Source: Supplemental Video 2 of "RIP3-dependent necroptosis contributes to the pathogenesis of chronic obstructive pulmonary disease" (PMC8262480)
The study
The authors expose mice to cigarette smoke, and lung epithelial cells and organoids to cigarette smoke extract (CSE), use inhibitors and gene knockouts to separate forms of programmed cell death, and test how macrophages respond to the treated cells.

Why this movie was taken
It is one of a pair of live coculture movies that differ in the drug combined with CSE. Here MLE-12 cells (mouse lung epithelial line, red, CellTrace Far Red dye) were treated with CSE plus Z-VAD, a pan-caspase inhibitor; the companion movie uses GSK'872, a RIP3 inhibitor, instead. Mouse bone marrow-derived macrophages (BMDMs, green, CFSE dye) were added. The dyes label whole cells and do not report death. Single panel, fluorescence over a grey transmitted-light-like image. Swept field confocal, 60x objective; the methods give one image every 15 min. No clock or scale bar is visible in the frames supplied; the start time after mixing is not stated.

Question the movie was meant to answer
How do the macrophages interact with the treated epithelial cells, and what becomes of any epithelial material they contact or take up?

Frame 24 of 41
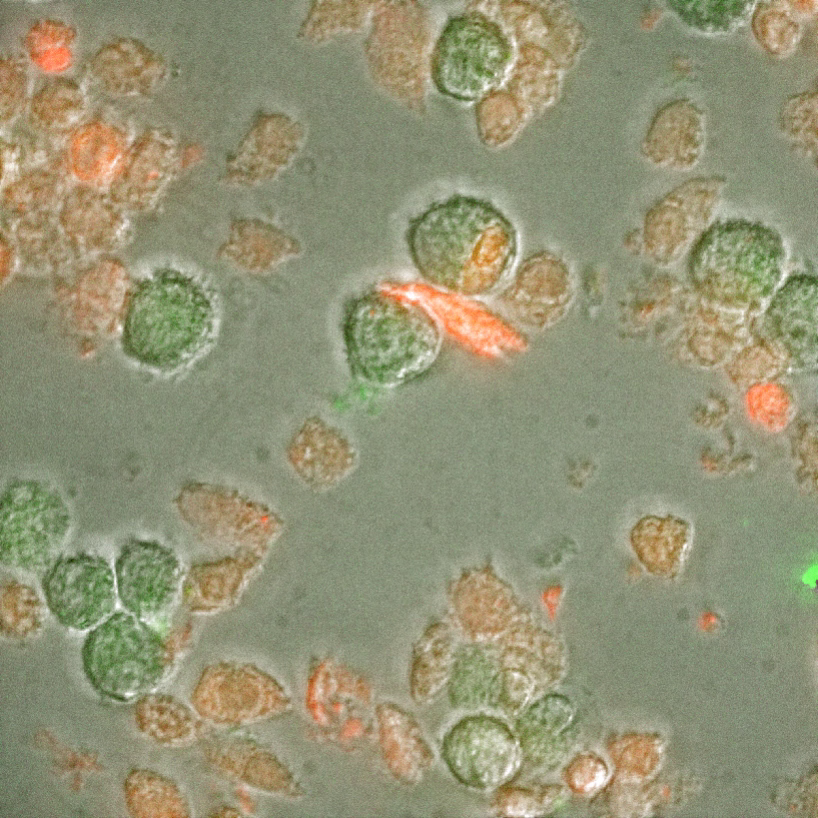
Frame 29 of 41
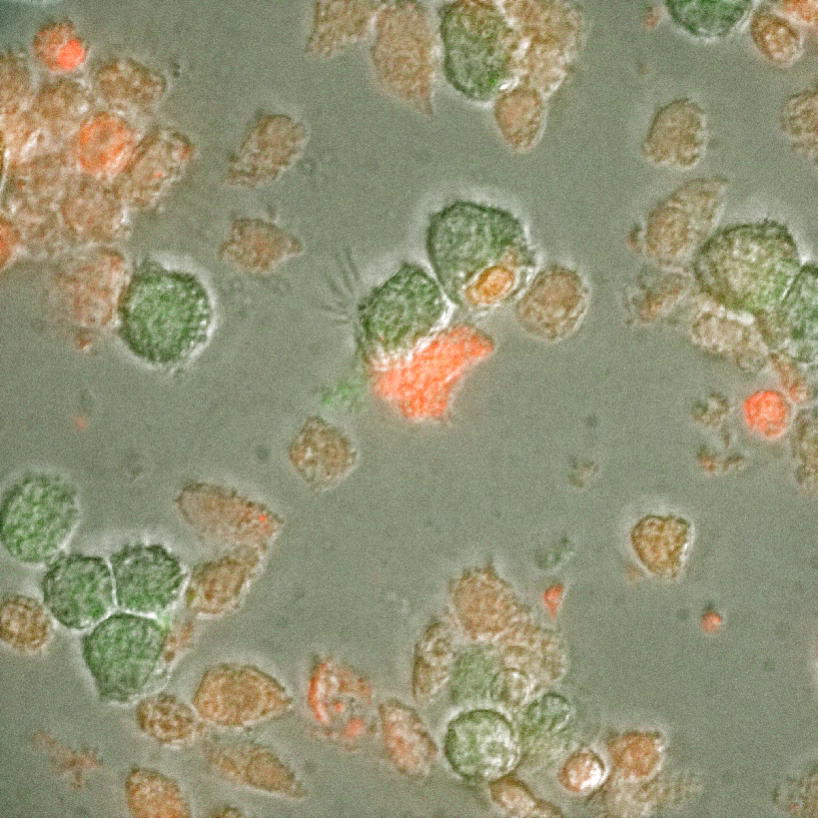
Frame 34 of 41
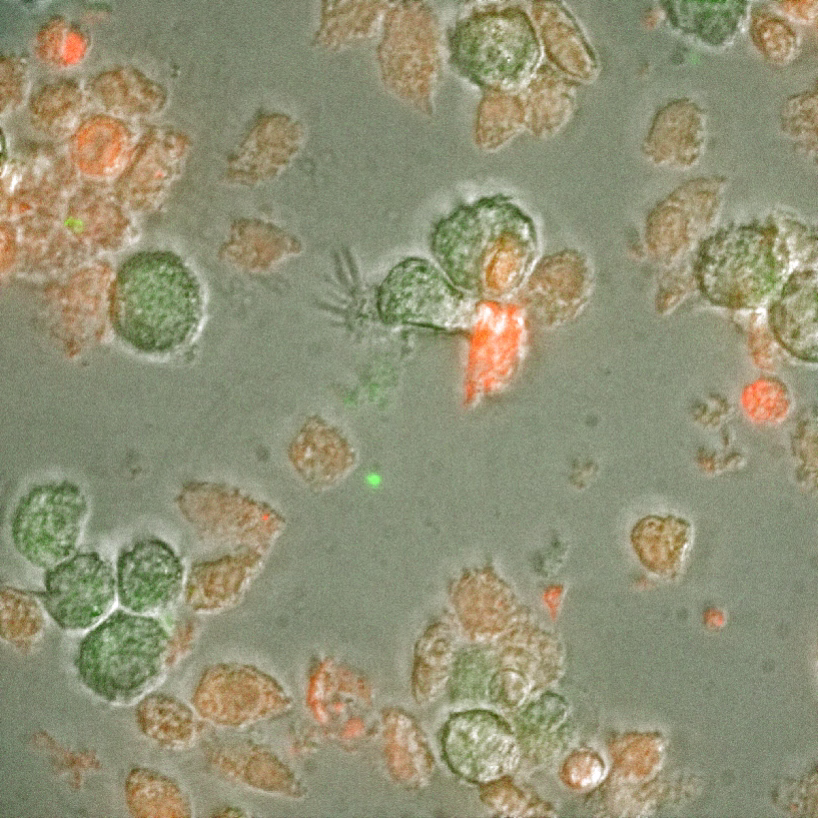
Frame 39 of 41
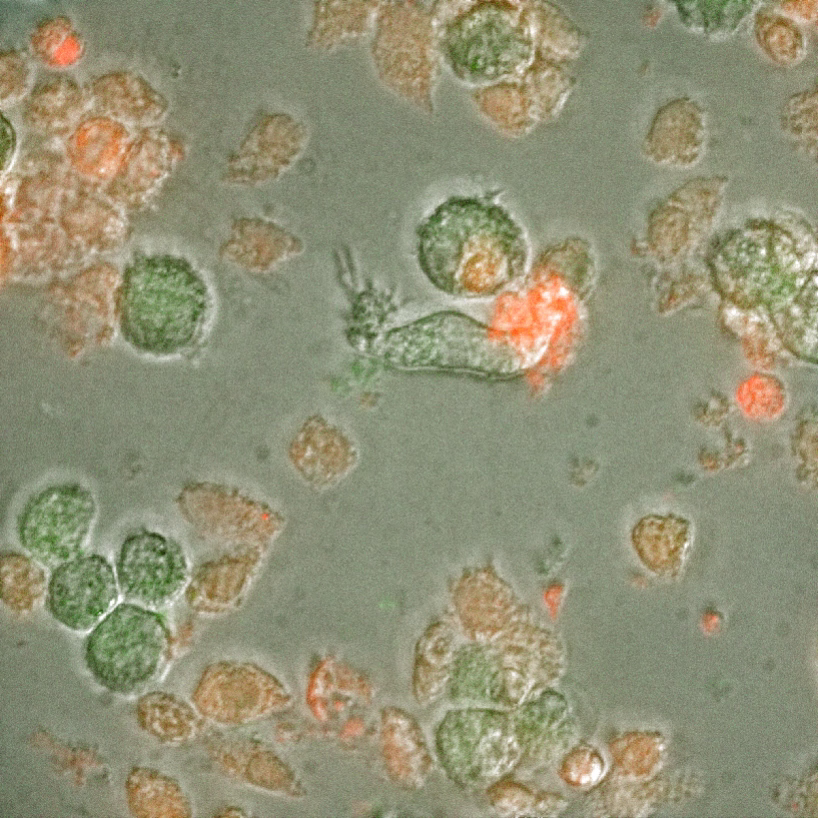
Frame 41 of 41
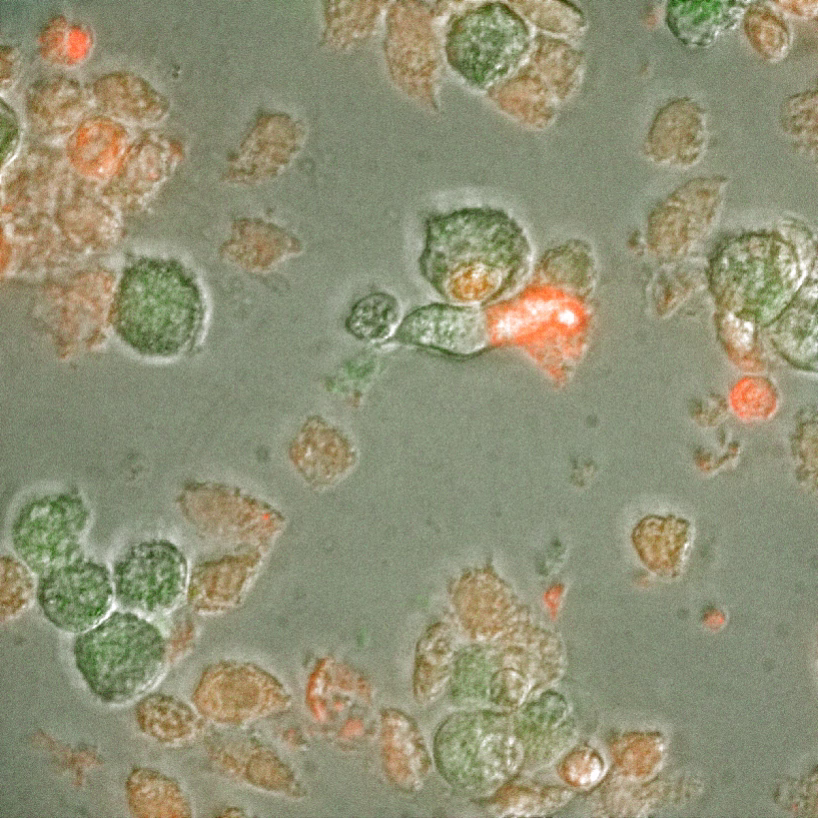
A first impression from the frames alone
Macrophage concentrates a granular, CFSE-poor knob at its rear, which ends as a sphere on a thin neck. Seen: while the macrophage stretches toward the target, a dark granular knob builds up where the fine processes meet the body. It stays in place while the body narrows beside it. In the last frame it is a smooth sphere on a thin stalk and the processes are gone. It carries less CFSE than the body. Inference: this could be an overstretched uropod, a bleb, a vesicle-rich piece sorted to the rear, or a cytoplasmic fragment about to be shed. It looks larger than I would expect for a typical migrasome. Shedding a fragment while pulling on a target that will not yield would be an unusual outcome of failed engulfment. Separation is not seen because the movie ends.

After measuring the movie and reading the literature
Macrophage's stuck rear rounds into a lobe
In one macrophage stretching toward a dying lung cell, the rear stays in place at the foot of its trailing fibres and, in the last frame, becomes a round granular lobe about half a cell wide, joined to the body by at most a very thin neck; whether it is shed or pulled back in was not filmed.

What is missing comes first: there is no nuclear, membrane or adhesion label, no myosin inhibition and no frame after 41, so the cause and fate of this structure cannot be tested here. It is seen in 1 of about 14 macrophages in the field, and the rest are mostly round rather than stretched, so they are weak controls.

That macrophage, in contact with a red epithelial cell, withdraws from about frame 27 and leaves fine trailing processes on its left. A small granular patch sits at their base by frames 30-33. The body slides back over it at frame 35 and moves off at frame 36, exposing a dark knob. Over the next 75 minutes (nominal 15-min interval) the knob stays in place while the body stretches. Its hand-outlined diameter goes from 37 to 46 px, about half a macrophage, although a fixed-window measure of dark area does not grow steadily. Up to frame 40 it is spiky and seems broadly continuous with the body. In frame 41, the last, it is round and smooth, and the processes have gone: texture over them drops from 16.0 to 5.8. A bright halo divides it from the body, with only a faint ridge as a possible neck. The shape change is real, but it rests on one frame.

The claim that the knob is poor in CFSE does not hold firmly. The knob-to-body ratio runs from 0.57 to 2.15, because the body has its own gradient and red spill at its front. The knob is only dimmer than the neighbouring rear of the body, as a thinner piece would be. Sorting of vesicles to the rear is not shown.

The simplest reading is an anchored trailing edge that rounds up on release. Adhesion, contraction and a role for the held target are inferred. Drift, repeated frames and red epithelial material do not explain it. Macrophage death is less likely, although other macrophages balloon or burst.

The companion movie gives no clean repeat. One macrophage trails a dark lobe, but it has 0.12-0.23 of the body's green and turns red, so it may be epithelial.

The source paper uses the movies only to compare digestion; its Figure 5 and Supplemental Figure 3 do not address the rear. The nearest known event is blebbisome release: part of a moving cell stays attached, is joined by a nanotube and is freed when that breaks. Failure of tail retraction in macrophages is also known, and migrasomes are too small. What is left as new is only the setting, a macrophage engaged with a target. It is one incomplete example of a known kind.

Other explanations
1. Fragment about to be or just shed, blebbisome-like (about 25%, a fate within the best explanation). For: a single lobe about half a cell wide, anchored rear, possible thin neck, same sequence published in other cells. Against: no separated, persistent or blebbing fragment filmed; nucleus untested.
2. Migrasome (under 5%). For: at the base of retraction fibres. Against: published 0.5-3 um, while this is about half a cell wide.
3. Debris or another cell alongside (about 8%). For: the body overlies the spot at f35 and f41 shows a near-complete gap. Against: seems continuous with the body at f39-40, no red. The green clump below it is a separate object, present from f3.
4. Early macrophage death or blebbing (about 8%). For: another macrophage balloons here at f16-19 and one looks burst in the companion. Against: the knob is dense and granular, not clear, and the body keeps remodelling.
5. The knob holds the nucleus (5-10%). Not testable with CFSE.
6. Drift or repeated frames: do not explain it. A focus change at f41 as part of the sharper outline was not separately tested; loss of the processes and the changed shape make it an unlikely sole cause.

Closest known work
Nearest: PMC11906356 (passages read), blebbisomes. In one retraction event part of a motile cell stays attached to the substrate, linked by a membrane nanotube, and is released when this is severed; 5-20 um, organelle-rich, no nucleus, fewer after myosin IIB knockdown. Same: one large anchored lobe, retraction, possible thin neck. Different: shown in cancer cells and fibroblasts and recovered from mouse bone marrow; the passages read do not show macrophages releasing them. Left as new: only a macrophage engaged with a target, without release, blebbing or lack of nucleus seen.
PMC12540046 (passages read): commentary on the same work.
PMC11473597 (passages read): migrasome review that lists mouse macrophages; 0.5-3 um, smaller.
PMC4848558 (passages read): macrophages lacking RhoA and RhoB fail to retract the tail. Same: rear stays while the body moves; different: genetic, no rounded lobe in the passages read.
PMC3808352, PMC9630475 (abstract openings only): neutrophil uropod retraction defects.
PMC12716991 (abstract opening only): target tension and macrophage nibbling; concerns the target.

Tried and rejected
Drift (under 1.5 px) and repeated frames (frame differences 11-16 throughout) as causes: rejected. CFSE depletion as a robust property: rejected, ratio 0.33 to 2.15 by region and frame. A first fibre window includes other cells before f24, and showed a weaker fall at f41 (7.5 to 6.7, control 4.7-4.8, from 10.1 at f39); the strip nearer the main processes showed the clear fall. Companion lobe as a clean repeat: rejected (little green, turns red). One search on macrophage blebbisomes was refused because the limit was reached, so absence from print was not tested for that exact case.

